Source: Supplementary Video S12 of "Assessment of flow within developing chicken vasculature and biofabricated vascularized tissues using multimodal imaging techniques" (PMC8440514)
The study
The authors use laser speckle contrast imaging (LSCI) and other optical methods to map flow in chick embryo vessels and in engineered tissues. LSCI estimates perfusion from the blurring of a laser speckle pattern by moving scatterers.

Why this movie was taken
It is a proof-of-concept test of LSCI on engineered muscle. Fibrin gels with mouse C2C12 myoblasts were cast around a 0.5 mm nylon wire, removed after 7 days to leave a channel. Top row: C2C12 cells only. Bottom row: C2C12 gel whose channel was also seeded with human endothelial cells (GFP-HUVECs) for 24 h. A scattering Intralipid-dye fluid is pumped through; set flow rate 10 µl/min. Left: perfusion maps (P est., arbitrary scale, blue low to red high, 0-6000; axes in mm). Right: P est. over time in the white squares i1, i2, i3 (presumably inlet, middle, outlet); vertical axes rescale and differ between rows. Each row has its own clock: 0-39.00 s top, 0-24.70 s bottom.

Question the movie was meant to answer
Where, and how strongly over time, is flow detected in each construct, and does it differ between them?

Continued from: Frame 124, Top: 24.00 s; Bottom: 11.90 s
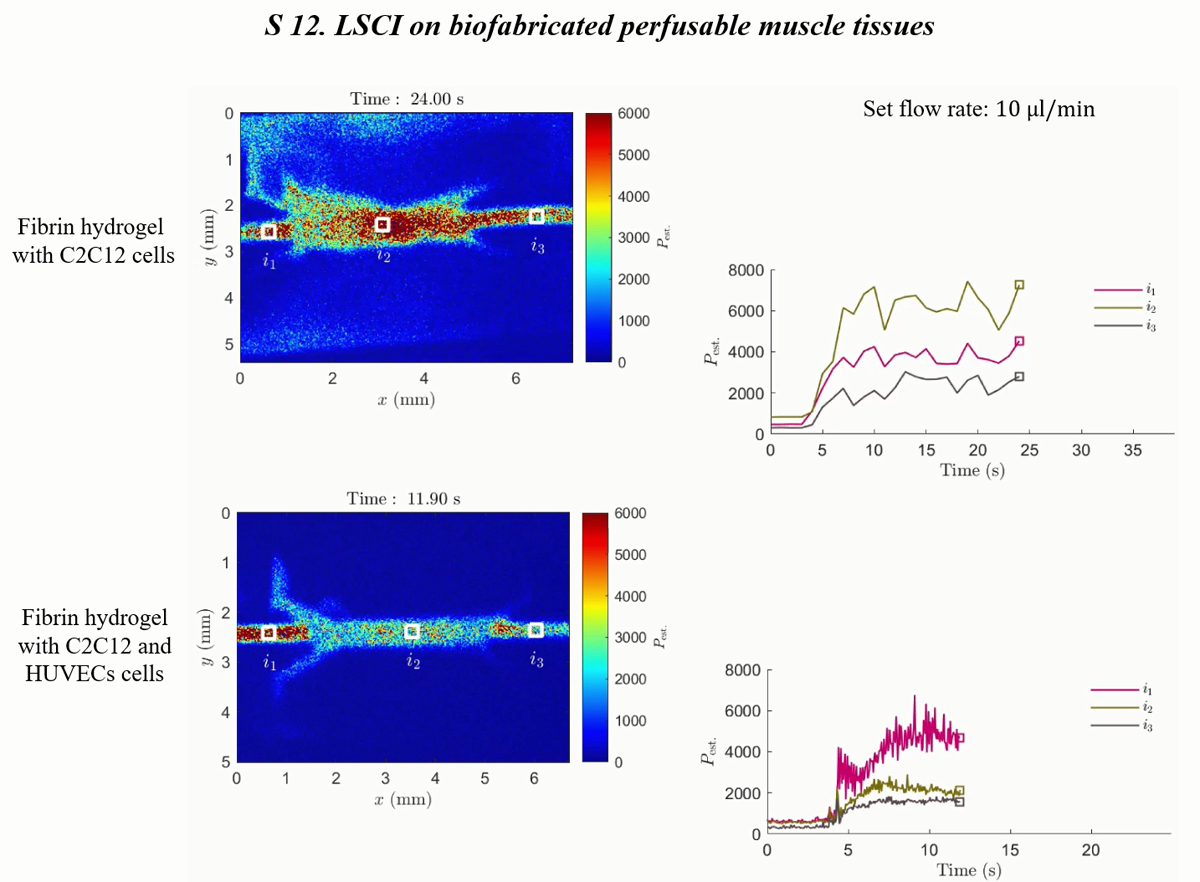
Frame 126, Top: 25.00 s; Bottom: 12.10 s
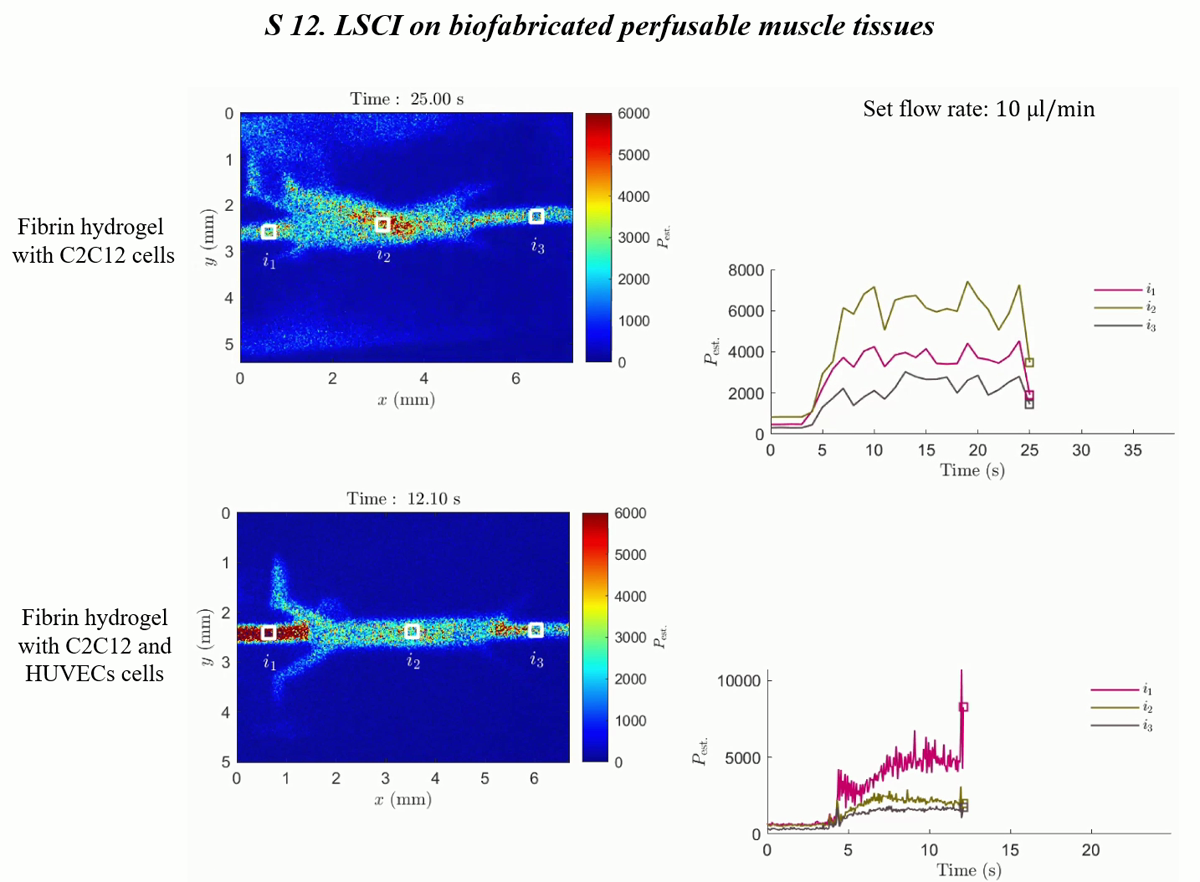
Drive through the C2C12-only construct probably weakens sharply. In one second P est. falls from about 4500 to 1900 at i1, 7250 to 3450 at i2 and 2800 to 1450 at i3, well below the plateau's earlier dips. These similar losses, roughly half at each site, point to a shared pressure drop, perhaps pump shutdown, rather than a local blockage. All sites remain at least four times baseline, so recoiling fibrin or tubing may still push fluid. The gel margins dim too, so less bulk motion may contribute. One sample cannot show whether flow is stopping.

In the HUVEC-seeded construct, flow is abruptly disturbed and the ends of the lumen decouple. Near 12.0 s, i1 leaps to about 10,700 while i2, after a brief spike, and i3 fall to about 1200 and 1000. In the same instant the surrounding gel more than doubles from its dark level and both arms brighten, so the whole construct was probably jolted; bulk motion cannot, however, explain the fall downstream. By 12.1 s gel and arms have largely settled and i2 and i3 recover to about 2000 and 1700, with i1 still near 8300. LSCI does not report direction, so backflow, fluid taken up by soft walls or motion of the inlet tube could explain the inlet. No signal persists outside the lumen and arms, so rupture is not evident.

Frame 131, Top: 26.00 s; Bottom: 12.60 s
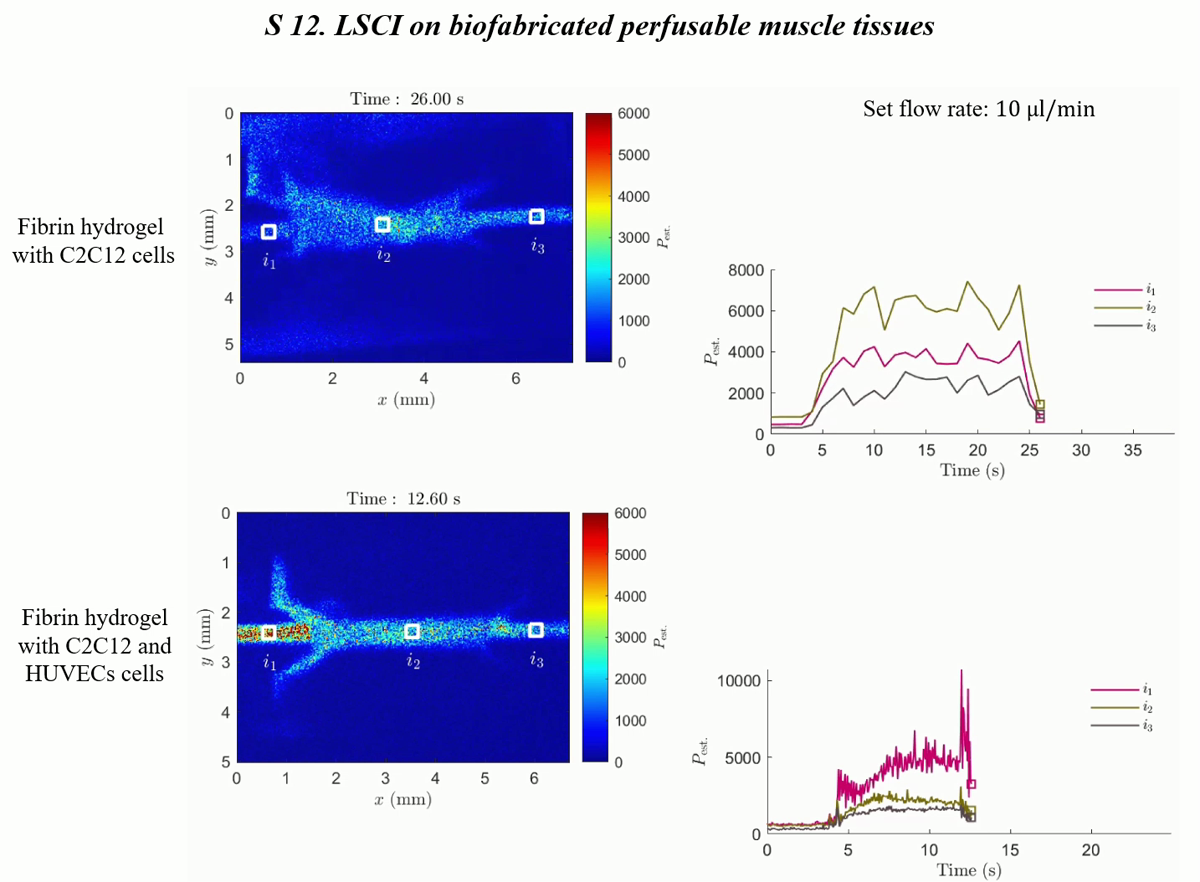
Pumped drive to the C2C12-only construct has probably stopped, leaving stored fluid to drain. In one more second P est. falls to about 800 at i1, 1450 at i2 and 950 at i3. Inlet and middle are now under twice baseline, but the outlet is still about three times baseline and reads above the inlet, with its stream still visible. That pattern fits stretched fibrin recoiling and pushing fluid out downstream after inflow ends, and makes a mere dip of the unsteady plateau unlikely. The myoblasts need not contract for this, and the flare's outline shows no sign of it.

The HUVEC-seeded construct is losing flow too, but less smoothly: i1 surges again to about 9500 near 12.4 s, then drops to about 3200, while i2 and i3 sag to about 1600 and 1100, all below plateau. Both arms brighten during the 12.4 s surge, but the surrounding gel brightens with them, and by 12.6 s the arms are only slightly above their level during pumping. A second jolt is therefore the simplest reading, perhaps from handling or stopping the pump; fluid pushed into the gaps beside the inlet tube is possible but not shown.

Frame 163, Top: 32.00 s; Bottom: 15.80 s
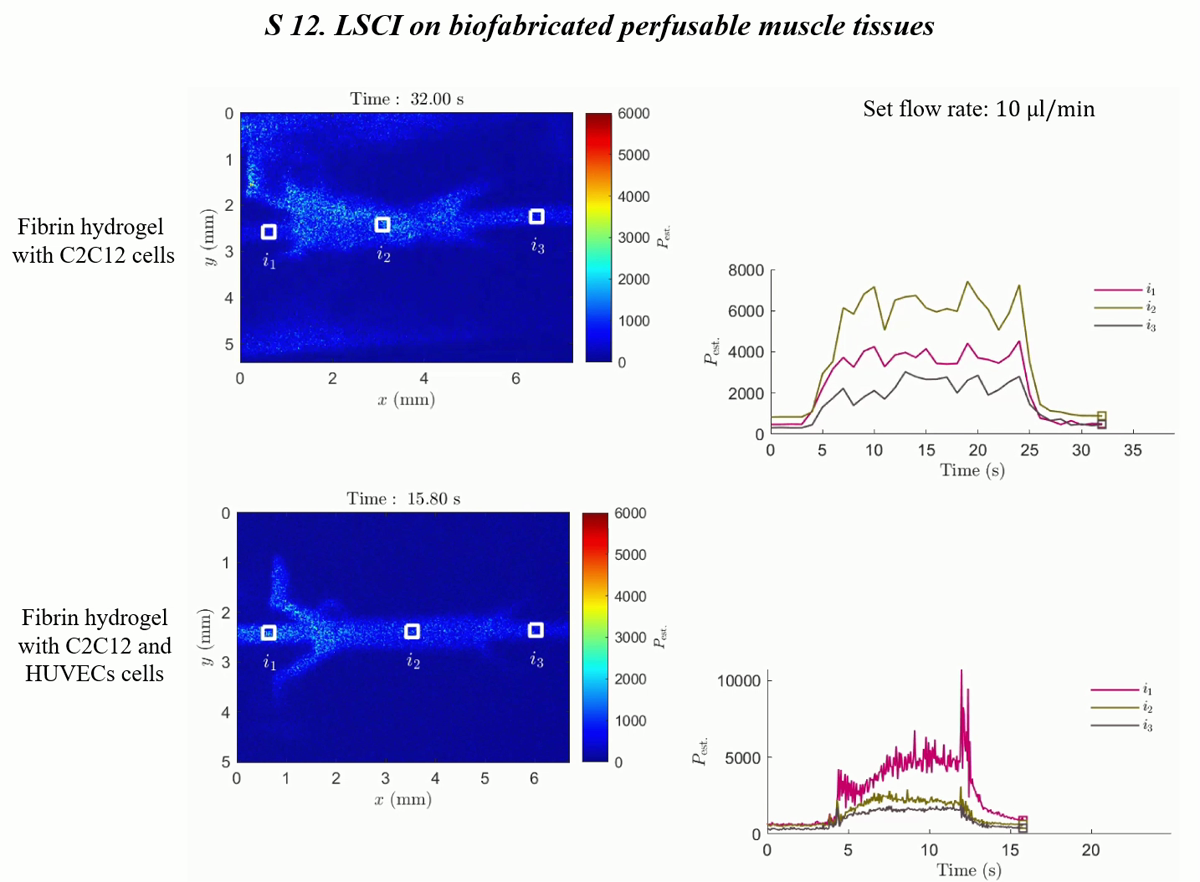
Driven flow has now largely ceased in both constructs, and each relaxes toward its pre-pump state. In the C2C12-only gel, the middle and inlet are essentially back at baseline (about 850 and 470), while the outlet lags near 450 against 305 and its stream has faded. That slower outlet decay still fits stored fluid draining downstream.

The HUVEC-seeded construct loses its motion unevenly: i2 and i3 approach baseline by about 14 s, but i1 decays smoothly from about 3200 to 900, still above its starting 670. Both arms are already near their resting level by about 13 s, so they do not share the inlet's tail. Fluid moving at the inlet without matching flow downstream or in the arms suggests slow movement within the inlet tube itself, such as recoil or backflow toward the pump.

Similar signals before and after pumping strengthen the view that the baseline is mainly Brownian motion in fluid-filled spaces. Neither lumen's outline has spread, so no large leak is evident, though slow seepage and an endothelial contribution remain untested.

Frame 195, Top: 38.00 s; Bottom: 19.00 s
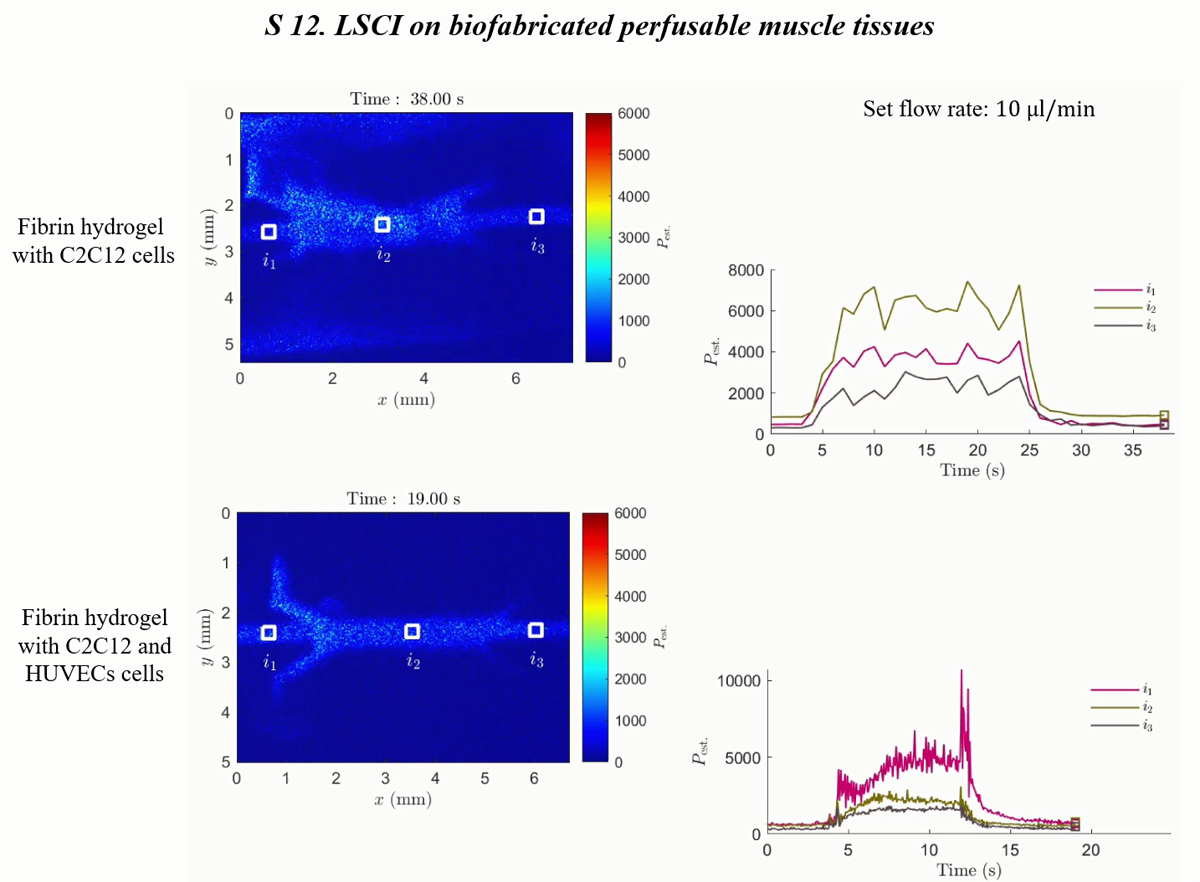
Both constructs have now come to rest, with little directed flow left in their channels. In the HUVEC-seeded gel, the inlet finishes its slow relaxation, with P est. at i1 easing from about 900 to 700, close to its starting 670, while i2 and i3 stay near 600 and 400. That long tail, confined to the inlet, fits pressure stored in tubing or soft fibrin bleeding off. The lumen and both arms keep a faint signal, as expected from Intralipid jiggling in still fluid.

The C2C12-only gel is flat, with i2 near 880 and i1 near 430. Its outlet settles around 400, above its original 305, with only a slow sag since 32 s, so I probably gave draining too much weight: residual seepage or a changed amount of scattering fluid could also hold it up.

Neither outline has spread or narrowed, so the map shows no visible leak or collapse. With one construct of each type and different lumen shapes, the contrast in flow cannot be credited to endothelium.

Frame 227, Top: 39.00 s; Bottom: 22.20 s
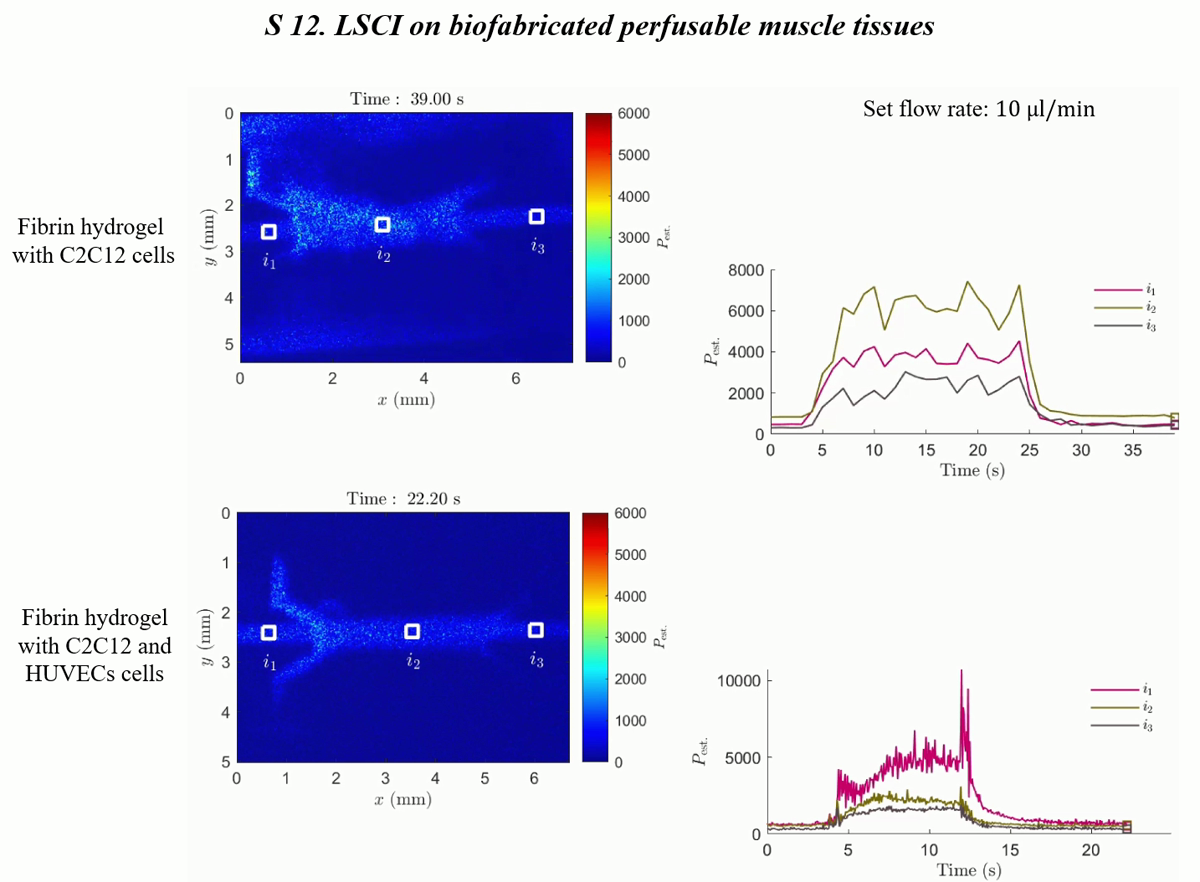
Both constructs stay at rest, and no new flow appears. In the HUVEC-seeded channel, i1 eases slightly further, to about 550, while i2 and i3 sit near 450 and 350. The inlet's tail was therefore not quite finished at 19 s, although the remaining change is close to the scatter. A brief brightening at the inlet near 21.1 s does not last. The C2C12-only construct reaches its final sample unchanged, near 850 at i2 and between 400 and 500 at i1 and i3.

The resting maps help interpret the driven phase. In the HUVEC-seeded channel, i1 and i2 read almost alike at rest, yet i1 was more than twice i2 under flow, so its excess probably reflected faster motion in the narrower inlet tube rather than more scattering fluid. In the C2C12-only gel, the middle exceeds the inlet by a similar factor at rest and under flow, consistent with depth or scattering raising its reading. Within the flare, though, the wide part near the inlet is at least as bright as the middle at rest but read only about half as high under flow, so fluid probably did speed up as the flare tapered. None of these patterns requires an endothelial effect.

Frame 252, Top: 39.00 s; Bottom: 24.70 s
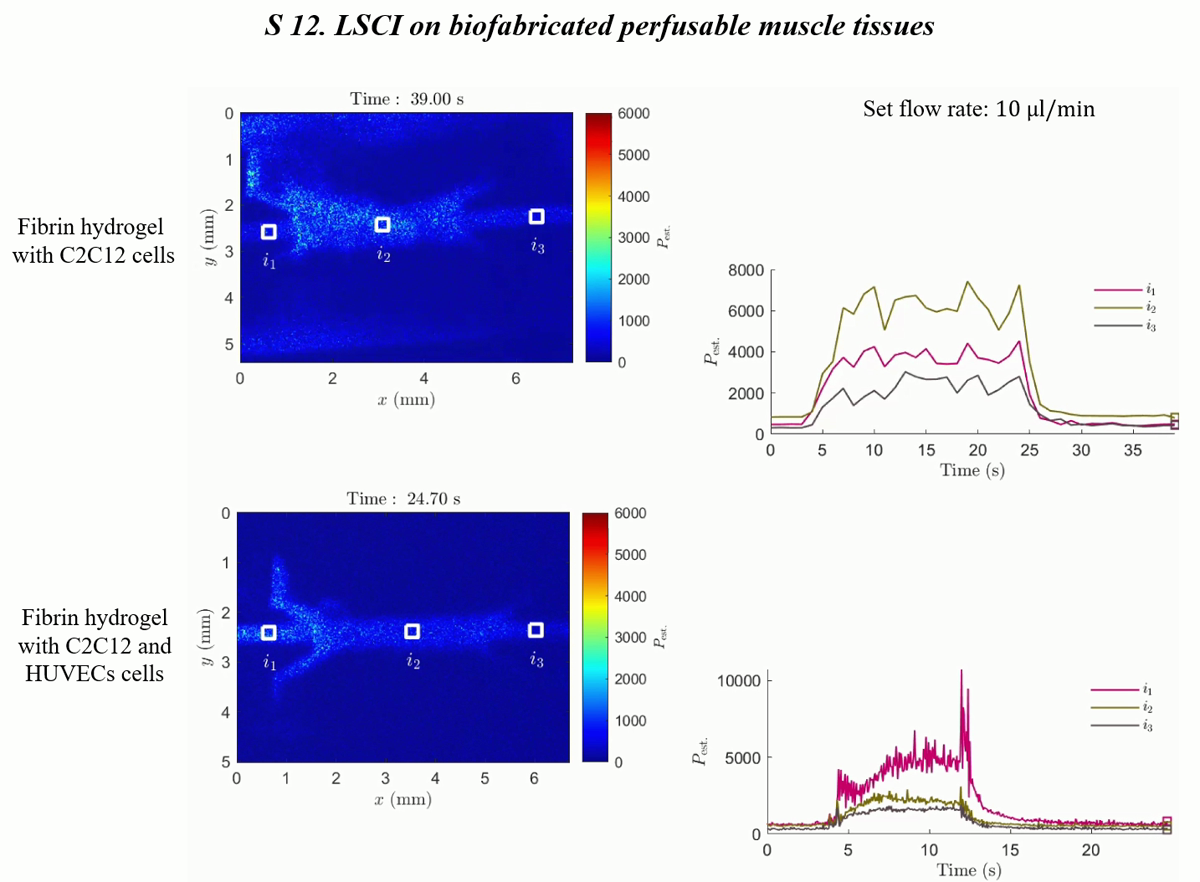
Both constructs end at rest, with no lasting directed flow. In the HUVEC-seeded channel, i1 lifts to roughly 700 in the last samples and the inlet brightens slightly, while i2 and i3 stay near 450-500 and 350. This is within the inlet's resting scatter and close to its starting level, so it is not renewed pumping. The dip to about 550 that I took as further decay was therefore probably scatter too. The lumen and arms keep their faint signal and outline, consistent with Brownian motion in still, retained fluid. The C2C12-only record had already ended.

Overall, both channels conducted flow from inlet to outlet and stopped without visible rupture or collapse. Flow read strongest in the middle of the C2C12-only flare and at the inlet of the HUVEC-seeded construct, which is probably a feed tube rather than the cell-lined channel. Lumen shape and depth probably explain much of that difference, with whole-gel motion adding to some of the swings; an endothelial barrier remains untested, and myoblast contraction was not evident.

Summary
Two engineered muscle tissues, myoblasts in fibrin around a wire-cast channel, carried pumped Intralipid; one channel was also seeded with HUVECs. Before pumping, the retained fluid gave a faint signal, probably Brownian motion. In the C2C12-only gel, the inlet rose first, between 3 and 4 s, when the downstream sites rose no more than the surrounding gel; by 5 s flow was clear to the outlet, too soon for a travelling front, so pressure probably set an already filled lumen moving. It held an uneven plateau from about 7 to 24 s, then fell to near baseline by about 28-30 s. In the HUVEC-seeded gel, bursts near 3.9 s and a 4.3 s surge led to flow that built from about 4.6 s and lasted to 12 s. At 12.0-12.4 s the inlet spiked while downstream flow fell, then the inlet relaxed slowly over several seconds. The 4.3, 12.0 and 12.4 s events also brightened the surrounding gel, so a jolt to the whole construct probably contributed. Stretched fibrin or tubing may have stored and released fluid. Both lumens kept their outlines, with no visible rupture, spreading leak or contraction.

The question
The movie answers this partly. It clearly shows where and when flow is detected: along both channels, from inlet to outlet. During the plateau (18 s top, 9 s bottom), P est. was about 3450, 6000 and 2000 at i1, i2 and i3 in the C2C12-only gel, and 4700, 2050 and 1550 in the HUVEC-seeded gel. Thus flow read strongest in the flare of the first and at the inlet of the second. The inlet and outlet streams are narrower than the lumen, and the inlet of the HUVEC-seeded gel ends squarely inside it, so i1 and i3 probably sample feed tubes and i2 is the best reading of the tissue channel itself. The 25 s/12.1 s and final frames show the stop and return to rest. The movie does not show why they differ: there is one construct of each type, with different shapes and sampling intervals, and P est. is not calibrated velocity. Motion of the gel raises it too.

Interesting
First, the two arms beside the inlet of the HUVEC-seeded channel rose far less than the lumen during flow and brightened most when the whole gel brightened (4.3, 12.0 and 12.4 s). They are probably fluid-filled gaps around the inlet tube rather than vessel branches. I am moderately sure they carry little through-flow; track beads and image the tube and gel structure.

Second, the inlet of the HUVEC-seeded channel relaxed over several seconds, more slowly than its downstream sites and arms, while the C2C12-only outlet settled near 400-500, above its original 305. During the C2C12-only plateau the outlet swings tracked the surrounding gel, so not all of them were flow. Compliant tubing or walls, seepage and motion could all play a part. I am unsure; compare rigid channels and cell-free gels, recording pressure and a fluorescent dextran, and subtract the gel signal.

Third, P est. changes sharply where streams widen, taper or narrow, so endothelial cells, especially those near the tube mouths, probably experience uneven shear. Myoblasts may have widened the C2C12-only flare by pulling on fibrin: human myoblasts compact fibrin gels that stay uncompacted without cells (PMC3338613). This is a guess; casting or the connectors could do it. Image lumen shape daily with and without contractility inhibition, and map HUVEC coverage and alignment against measured velocity.

